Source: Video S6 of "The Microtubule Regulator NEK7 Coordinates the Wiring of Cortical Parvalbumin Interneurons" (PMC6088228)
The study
The authors look for genes expressed differently by mouse cortical interneurons and pyramidal cells during wiring, and test what one of them, the kinase gene Nek7, does in interneuron axons.

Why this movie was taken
It is one of three conditions filmed to follow axon growth in culture. Primary cortical neurons from Nkx2-1Cre mouse embryos were transfected at 4 days in vitro with Cre-dependent plasmids and filmed at 7 days. In this condition (if Video S6) the cell carries Nek7 shRNA plus mNek7, an shRNA-resistant full-length Nek7. mCherry, shown in grey, fills the axon; the red line is drawn by the authors to track the axon's angle. Single panel, confocal Z projections. The methods give one stack every 2.5 min for 1 h; this file has 19 frames, with no clock or scale bar visible in the frames supplied.

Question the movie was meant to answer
How does the growth cone move in this condition, in speed and in direction?

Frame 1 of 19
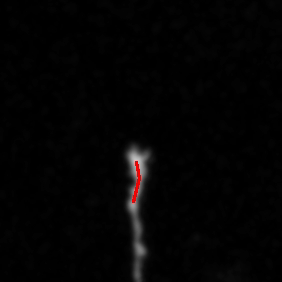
The axon of a cortical interneuron ends here in a growth cone, the motile tip that extends and steers it. In growth cones generally, actin polymerises at the leading edge and drives filopodia and lamellipodia outward, while myosin-powered retrograde flow pulls actin back. Adhesion to the substrate turns that flow into traction, and microtubules advancing from the shaft consolidate whichever side wins, so speed and direction depend on coupling the two polymers. Nek7 is a kinase linked to microtubule regulation in other cells. If this is the rescue condition, shRNA removes the endogenous protein and resistant mNek7 replaces it, testing whether any change in growth seen with knockdown is really due to Nek7 loss.

The tip is now compact and slightly wider than the shaft, with a blunt main lobe and a shorter side protrusion, so it probably has more than one possible direction of advance. Behind it the axon is continuous, with gentle bends and local swellings that may hold organelles or cargo. The authors' traced line bends just behind the tip, giving a starting angle. mCherry reports cytoplasmic volume, so actin, microtubules and Nek7 itself are unseen, and thin filopodia could be missed. One frame cannot show whether the cone is advancing, paused or retracting.

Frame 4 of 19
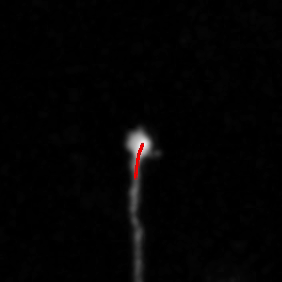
The growth cone samples directions, drops most of them and moves forward. It first spreads and sends a broad lobe to one side, swinging the authors' line sharply that way. By the next frame the lobe is gone, the cone has narrowed and a finger reaches straight ahead. The rounded cone now fills ground up to about where that finger ended, and its former rear has thinned into shaft. This fits the protrusion, engorgement and consolidation sequence known from other growth cones: actin-driven extensions probe, and those that gain adhesion and microtubules probably draw cytoplasm in.

The brighter mCherry means a thicker tip, from inflow or from contraction and weaker adhesion, so a pause is possible. A thin side process near its base shows that lateral probing continues. The shaft swelling shifted toward the soma and then left view, consistent with retrograde cargo if it is the same one. Front and base have both advanced by more than half a cone length, all of it after the lobe was dropped. The traced line now tilts mildly to the side opposite the lost lobe, so that lobe did not set the heading. A role for Nek7 cannot be judged from this condition alone.

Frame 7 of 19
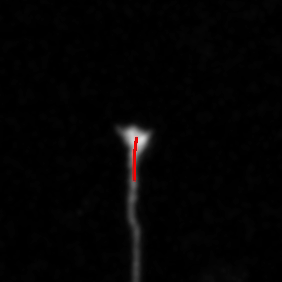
The growth cone keeps probing but scarcely advances, so the pause raised earlier now looks likely. The side process near its base disappears as a long, thin process shoots obliquely ahead. That process does not become the new axon: it is replaced by a thick lobe closer to the cone, on the same side, with a dim gap between lobe and main body. The two then become one fan with a pointed extension at each corner, and its front ends about where the rounded cone's front was.

Probably actin assembly drove the thin process, which then shortened or folded back as retrograde flow and myosin pulling outweighed adhesion. The gap may have filled with a lamellipodial veil, or the lobe was simply drawn back in. The traced line swings toward the probing side, then back to nearly straight ahead, so this excursion did not lastingly turn the axon.

A shaft swelling briefly reappears toward the soma, which weakens my earlier reading of steady retrograde cargo.

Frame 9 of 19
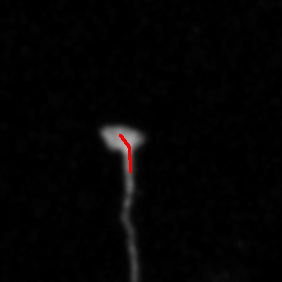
The growth cone trades forward progress for spreading, building out mainly on one side of its neck. The pointed corners of the earlier fan give way to a broad, smooth-edged lamella. First the cone widens across the axon; then its larger lobe deepens backward, while the front edge stays almost where it was. Peak mCherry falls in the cone while its total rises by about a fifth, so the cone has probably flattened and also taken in cytoplasm. That supports spreading on the substrate rather than contraction. Actin assembly between the former corner filopodia, probably branched, could produce such a veil.

The traced line now bends clearly toward the larger lobe, a candidate turn. The shaft shifts to that side too, most at its bend well behind the cone, somewhat less near the cone and least toward the soma. The bend therefore sharpens rather than straightens, so a simple taut pull from new adhesions is unlikely; slack, compression or a little field drift may contribute. Lasting turning would need that lobe to become shaft, and earlier lobes were lost.

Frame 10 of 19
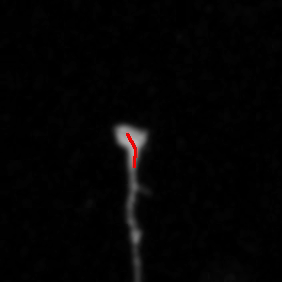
The growth cone withdraws much of the lobe it had built to one side, so the candidate turn loses ground. The outer edge of that lobe moves in toward the neck while the opposite corner and the front stay nearly in place, leaving a narrower, wedge-shaped cone. Adhesion there was probably too weak to hold against retrograde flow and myosin contraction, or actin assembly slowed. The traced line still leans toward the lobe, but less.

The shaft shifts back away from the withdrawing side, again most at its bend and least toward the soma, so the bend eases. Release of slack or compression could do this as well as release of a sideways pull, and since the proximal shaft also moves somewhat, field drift may contribute.

Well behind the cone, the shaft now bears a thin, dim side process, pointing obliquely backward; a faint trace nearby in the previous frame may be its start. It is probably an actin-based filopodium, and only persistence would suggest a branch. A swelling farther toward the soma could be cargo, but its direction of travel is unknown.

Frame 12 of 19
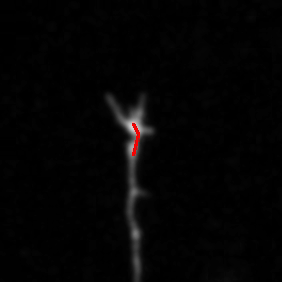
The growth cone ends its pause: it abandons the broad lamella and sends out several narrow processes. The lobe on the probing side first sharpens to a point while the opposite side fills out. Between the next two frames the sheet gives way to two long prongs reaching well beyond the old front, plus a short stub on the opposite flank. The veil between them probably collapsed as bundled actin drove the prongs outward, though some could be ribs left as the sheet withdrew.

The cone body also moves forward and becomes small. It does not brighten as it shrinks, while the total mCherry of prongs, body and new shaft stays about constant, so cytoplasm was redistributed into the prongs and the shaft behind rather than concentrated in the body. The former neck is now a narrow shaft with a slight swelling, suggesting early consolidation. The traced line still leans toward the longer prong, but the competing prong leaves the heading unsettled.

The shaft's side process vanished, then returned near the same site, favouring a recurrent protrusion spot over a stable branch. The swelling nearer the soma did likewise, so transient loss of visibility is possible for both.

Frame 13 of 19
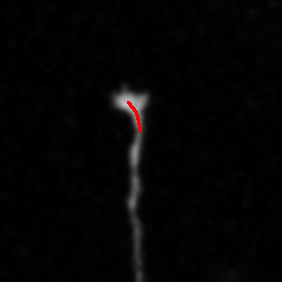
The growth cone makes its clearest forward step so far, moving its body into the ground its two prongs had reached. The broad new cone has corners close to the old prong tips, and a long, narrow shaft now runs where the cone body sat. This fits engorgement followed by consolidation: the prongs probably held enough adhesion for actin-based traction and entering microtubules to draw cytoplasm forward, while the rear contracted into shaft. The opposite stub is gone, and a short, faint process already probes ahead.

Neither prong simply won. Most of the cone lies toward the longer one, as the traced line shows, but the new shaft runs nearer the base of the shorter one, so a lasting turn remains unproven.

The swelling behind the former neck stays behind instead of following the cone, so it is probably cytoplasm or organelles left in the new shaft. The side process farther back disappears again, further evidence against a stable branch.

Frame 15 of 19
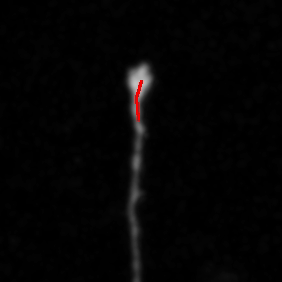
The growth cone makes another strong forward step and drops its lean to the formerly favoured side. First it splits: a bulky lobe holds that side while two thin processes, probably actin-based filopodia, reach out from the other, and the traced line becomes nearly straight. Most of the advance then comes in the next single interval, when the cone gathers into one compact body ahead of the old cleft, between the lobe and the oblique process. Traction from both sides probably pulled the cytoplasm forward, or the lobe folded in as adhesion there failed.

The former cone base is now a tapering neck nearly in line with the shaft, as expected of consolidation, and the traced line tips mildly to the opposite side. The candidate turn has therefore not lasted: the largest lobe did not set the heading.

The shaft swelling left behind earlier does not move forward with the cone, so field drift is unlikely to explain the advance. Short side processes now mark the shaft at two places, showing that protrusion continues behind the tip.

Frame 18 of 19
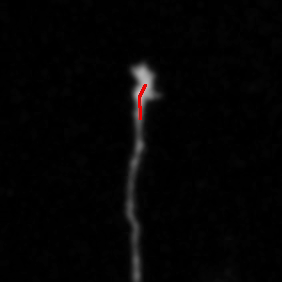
The growth cone stalls after its forward surge and goes back to sampling directions. It first sends several short points from its leading edge, then spreads sideways while its rear narrows into a longer neck, as if starting another step. By the last frame this is undone: the front has barely gained ground, the cone is a slanting body, and the new neck has widened again and bears a side process. Cytoplasm probably flowed back, so early consolidation here is reversible, although the neck formed before it remains shaft.

The traced line straightens, tilts toward the formerly favoured side, then swings to the other. That last angle follows a kink at the cone's base, while the front leans the opposite way, so it is not a settled heading.

The shaft bows more sharply without tip advance, suggesting slack from reduced tension, or added length. Both shaft side processes are gone. A shaft swelling now lies farther toward the soma, possibly retrograde cargo if it is the same one.

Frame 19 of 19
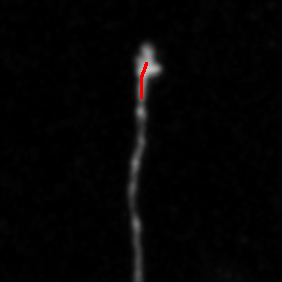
The growth cone breaks out of its stall, advancing by somewhat more than half its own length in this last interval. Its body now straddles and passes the previous front, and the former cone base, which had widened and borne a side process, is narrow shaft. Consolidation that had just reversed thus resumes, probably as renewed adhesion let actin-based traction pull cytoplasm forward while the rear contracted. A new swelling just behind the old base may be cytoplasm or organelles left behind.

The shaft keeps about the same depth of bow as the tip advances, though its contour is a little smoother. The step therefore did not visibly pull the shaft taut; the axon probably gained length, or adhesion holds the bend in place. The older distal swelling barely moves, arguing against field drift.

The front now points nearly straight ahead, with a thick lobe to one side. The traced line still leans that way, but less. Overall, this axon advances in bursts between pauses while its heading swings without a lasting turn; crediting Nek7 requires comparison with the control and knockdown movies.

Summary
This interneuron axon extends through a growth cone, where actin-driven protrusion, adhesion and microtubule entry are thought to combine into traction; only mCherry-filled cytoplasm is visible here. Times assume 2.5 min per frame from frame 1. The cone first probed and advanced by more than half its length (0–7.5 min), then nearly stopped until 25 min. During that pause it spread into a broad, one-sided lamella (about 20 min), taking in cytoplasm as it flattened, and withdrew much of that lobe by 22.5 min. It sent out two long prongs by 27.5 min, its body filled the ground they had reached (30 min) with narrow shaft forming behind, and it surged again by 35 min. It stalled until 42.5 min, when a newly narrowed neck widened again, then advanced by somewhat more than half a cone length by 45 min. Engorgement followed by consolidation, probably powered by actin-based traction, explains these steps. The shaft behind stayed nearly straight apart from shallow bends, which the last step did not pull taut, and side processes on it came and went.

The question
The movie answers partly. The growth cone moves forward in bursts separated by pauses: it advances in frames 2–4, nearly stops in frames 4–11, steps forward in frames 11–13 and 14–15, stalls through frame 18 and steps again in 18–19. Over the movie it gains roughly three to four cone lengths, about four fifths of it in the second half. Its local heading swings to both sides (frames 2, 4, 9, 13, 15, 17 and 18), yet its overall path stays nearly straight. Without a scale bar, absolute speed cannot be given; if the files share a scale, the tip covers about 70% of the distance seen in the matching control movie. The traced line bends by about 20° per frame on average, much as in the knockdown movie and more than the roughly 12° in the control. So this cell alone does not look control-like, although the authors report that mNek7 rescues turning angle across neurons; their measure may differ from the bend within a frame. One axon per condition, with the condition inferred from file order, can neither show nor refute rescue.

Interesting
1. The largest lobe did not predict growth direction: the broad lamella withdrew, and the later bulky lobe did not set the path. Perhaps microtubule capture or adhesion, rather than spread area, selects the heading. In other growth cones, momentary shape also correlates only weakly with the next step or turn (PMC4353455). The observation is fairly secure, the cause a guess. Imaging EB3 comets with an actin reporter would test it.

2. Neck formation reversed near frame 18 and resumed by frame 19. Early consolidation may stay labile until microtubules bundle, a step Nek7 might influence; in dendrites it acts partly through Eg5-dependent microtubule stabilization (PMC5997995). The widening is clear, but the mechanism is speculative. Compare neck reversals and microtubule bundling across the three conditions, with faster imaging.

3. A shaft side process recurred near one site (frames 10, 12 and 15). This could mark a local actin patch or an adhesion that favours branching, although no stable branch formed. Confidence is moderate, because dim processes may be missed. Longer imaging with an actin reporter, then local actin disruption, would test whether the site persists and can become a branch.

